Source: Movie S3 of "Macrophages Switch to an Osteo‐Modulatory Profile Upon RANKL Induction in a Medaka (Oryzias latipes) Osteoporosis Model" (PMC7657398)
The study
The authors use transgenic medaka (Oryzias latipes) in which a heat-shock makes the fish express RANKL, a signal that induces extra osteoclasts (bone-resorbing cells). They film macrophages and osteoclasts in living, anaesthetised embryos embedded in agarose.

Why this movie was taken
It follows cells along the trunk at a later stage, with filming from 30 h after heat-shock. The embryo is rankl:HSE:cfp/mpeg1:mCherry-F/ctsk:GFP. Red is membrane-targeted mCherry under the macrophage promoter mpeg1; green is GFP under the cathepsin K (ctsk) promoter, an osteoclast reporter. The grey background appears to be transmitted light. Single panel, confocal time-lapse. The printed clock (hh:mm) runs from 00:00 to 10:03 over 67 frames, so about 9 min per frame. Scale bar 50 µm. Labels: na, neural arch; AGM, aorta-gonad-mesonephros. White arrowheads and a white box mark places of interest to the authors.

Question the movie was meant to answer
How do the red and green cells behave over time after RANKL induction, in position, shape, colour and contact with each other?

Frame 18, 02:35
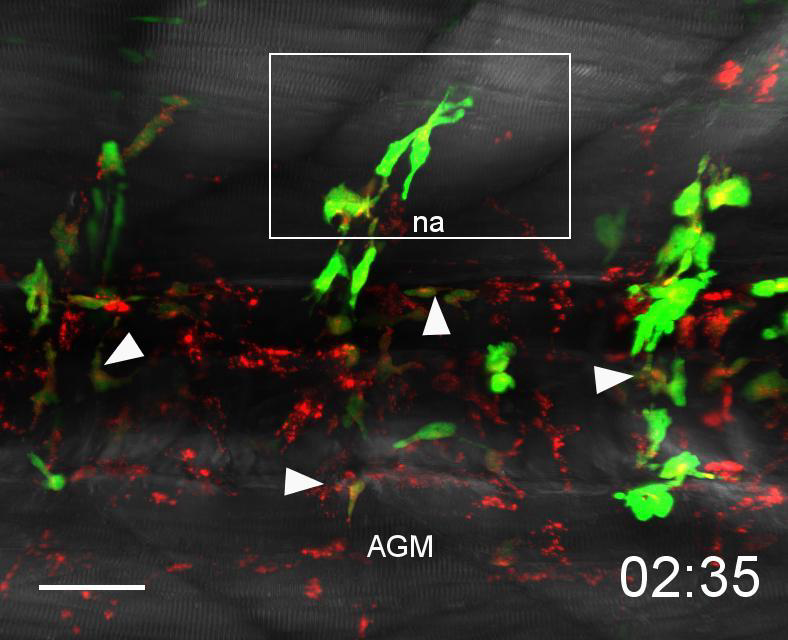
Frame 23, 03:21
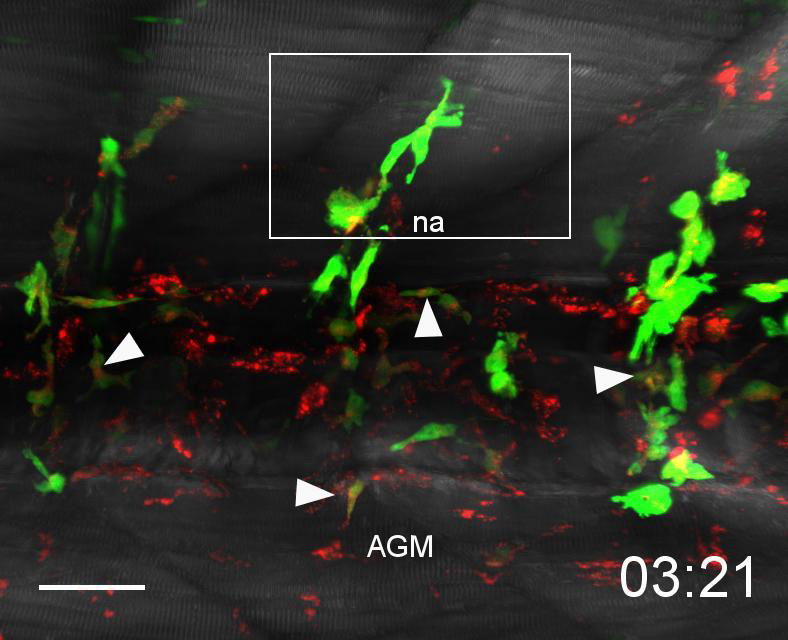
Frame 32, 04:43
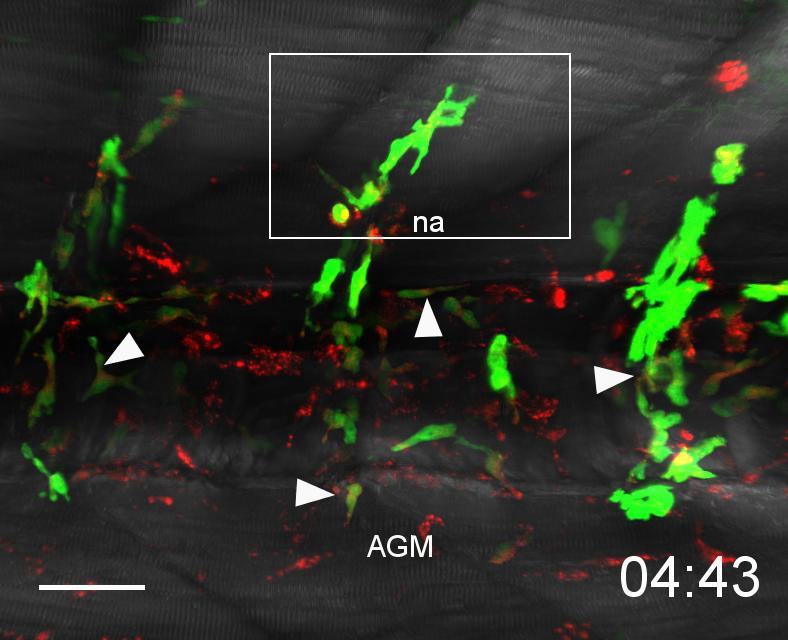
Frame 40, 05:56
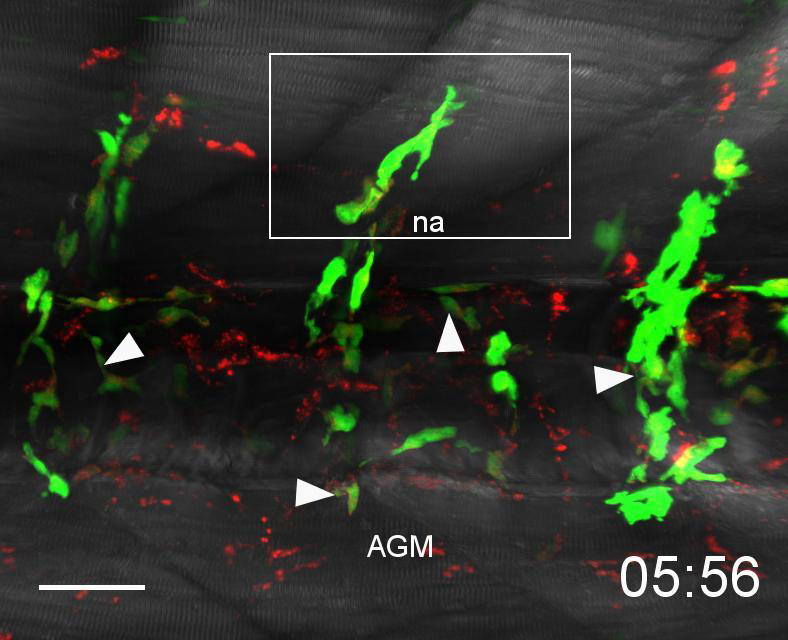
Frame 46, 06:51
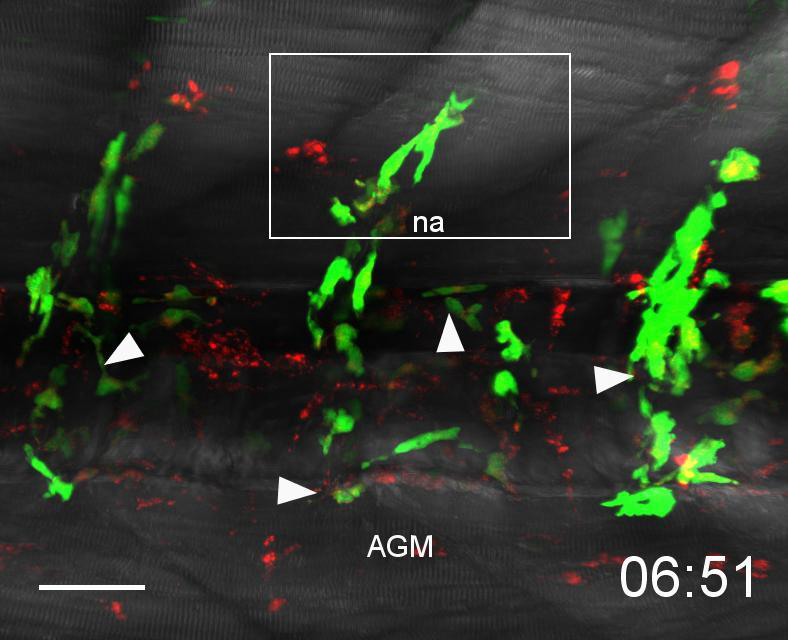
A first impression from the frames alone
Macrophage cargo loses most of its GFP within about one frame while mCherry remains. Seen: a round GFP-bright body sits inside an mCherry envelope at 04:43 to 04:52, turns orange by 05:01, leaves the arch, and has no visible GFP by 05:38. Established: GFP is acid-sensitive and mCherry persists better in lysosomes, while stopping a promoter would leave GFP for many hours. Inference: phagosome acidification of an engulfed osteoclast piece. It also means double-positive cells fall into two kinds, separated by GFP kinetics.

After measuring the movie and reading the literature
Swallowed bone-cell bodies lose their green signal
Round pieces of bone-resorbing cells that appear to be taken up by macrophages lost green signal in five of six followed cases, two of them completely, while neighbouring living bone-resorbing cells stayed green; acid digestion is the likely but untested cause.

Two tests that the mechanism needs cannot be run here: there is no pH probe or inhibitor, and no z-stack. Acidification and full enclosure are therefore inferred. What is seen is a fall in green.

In this movie, osteoclasts induced by RANKL begin to die on a neural arch and macrophages remove them. The first reader's early event is real. At frames 31-33 part of an osteoclast rounds up beside red macrophage puncta. The body, about 10 um across, then leaves with a red cell along one unbroken path. Its core GFP reads 208, 195, 110, 80, 47, 32 and 3 in frames 32-38; the first two values are partly clipped. The loss is fast but not a one-frame event: at least 44% in one frame, then a display half-life near 15 min, and background by 05:38. Live osteoclasts stay flat, there is no drift, and the body keeps its size.

I followed six such bodies, four here and two in Movie S4. Green fell by at least 30% in five of six and reached background in two of six. One body lost no displayed green before the movie ended, and it was close to clipping. The large S4 body faded more slowly and levelled off before leaving the box. There is thus no shared rate. Movies S5 and S6 offered no case.

The best reading is maturation of a phagosome holding a dying osteoclast or a piece of it. In Drosophila, GFP in engulfed corpses quenches as the phagosome acidifies, maximally near 25 min, which fits the main event. Proteases acting on GFP would look the same, and the slower S4 body leaves room for that.

Red in the body does not just persist; it rises. I considered delivery of macrophage membrane into the phagosome, but in two of four readable bodies red rose before green fell. A red envelope seen above and below the body in a projection is simpler.

The source paper already says that macrophages engulf and digest apoptotic osteoclasts. Fig S2 shows a later event in the same box, with cleaved caspase-3; Fig S1 covers motility only. I found no GFP-loss timing or acidity reading in the passages read. What remains new is small: a measured green-loss curve for presumed osteoclast cargo in a living fish. It suggests a way to tell cargo from differentiating double-positive cells, but that division was not tested on a population.

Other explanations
1. Proteolysis rather than pH as the main early cause: same curve, about 25%; the slow, levelling S4 body does not decide between them. 2. Leak or dilution of GFP into the macrophage: size steady for A and green does not spread through the red cell; about 5%. 3. Bleaching, focus or z-drift: neighbours stable and red rises in the same pixels; about 4%; could explain A's last step to zero. 4. A living double-positive cell switching off ctsk: would need stable GFP to vanish with about a 15-min half-life; about 3%. 5. Cell swap: A has one red body on its path, about 3%; less secure for the small S4 body. 6. A red macrophage lying above or below explains rising red, not falling green.

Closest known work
PMC7657398 (source, opened): engulfment and digestion of dying osteoclasts in this same box; no GFP-loss curve or pH reading. PMC7612538 (opened, passages): nearest outside paper; Drosophila macrophages, GFP quenches as corpses acidify, uptake 5-7 min, maximal acidification about 25 min, with a real pH probe; not osteoclasts or fish. PMC4553390 (opened, passages): zebrafish mpeg1:mCherry microglia and GFP neurons; engulfed label later disappears, read as degradation. PMC9674339 (opened, keyword passages): zebrafish microglial efferocytosis; no quenching in what I read. PMC7938889 (opened, one passage): osteoclast recycling, a different fate. PMC6961211 (search abstract only): tandem mCherry-GFP turns red-only in lysosomes. Left as new: only the loss curve for osteoclast cargo in living medaka, in 6 bodies of 2 movies.

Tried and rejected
Duplicate frames and drift: none. Bleed-through: median green 4-7 in strong red. Bleaching: neighbours flat. Shrinkage: A's size flat to frame 36; frame 37 is cut by the drawn white box line. Automated round-blob detector mostly found yellow spots on live osteoclasts; not used. Box totals of green within red pixels in S4 did not fall cleanly and were contaminated by the drawn box and live osteoclasts; not used. A red cell overlapping a live osteoclast, frames 18-41, did not remove its GFP (1 case). My earlier idea that red filling coincides with green loss held in only 2 of 4 readable bodies and was downgraded. The claim that double-positive cells fall into two kinds by GFP kinetics was not tested on a population.

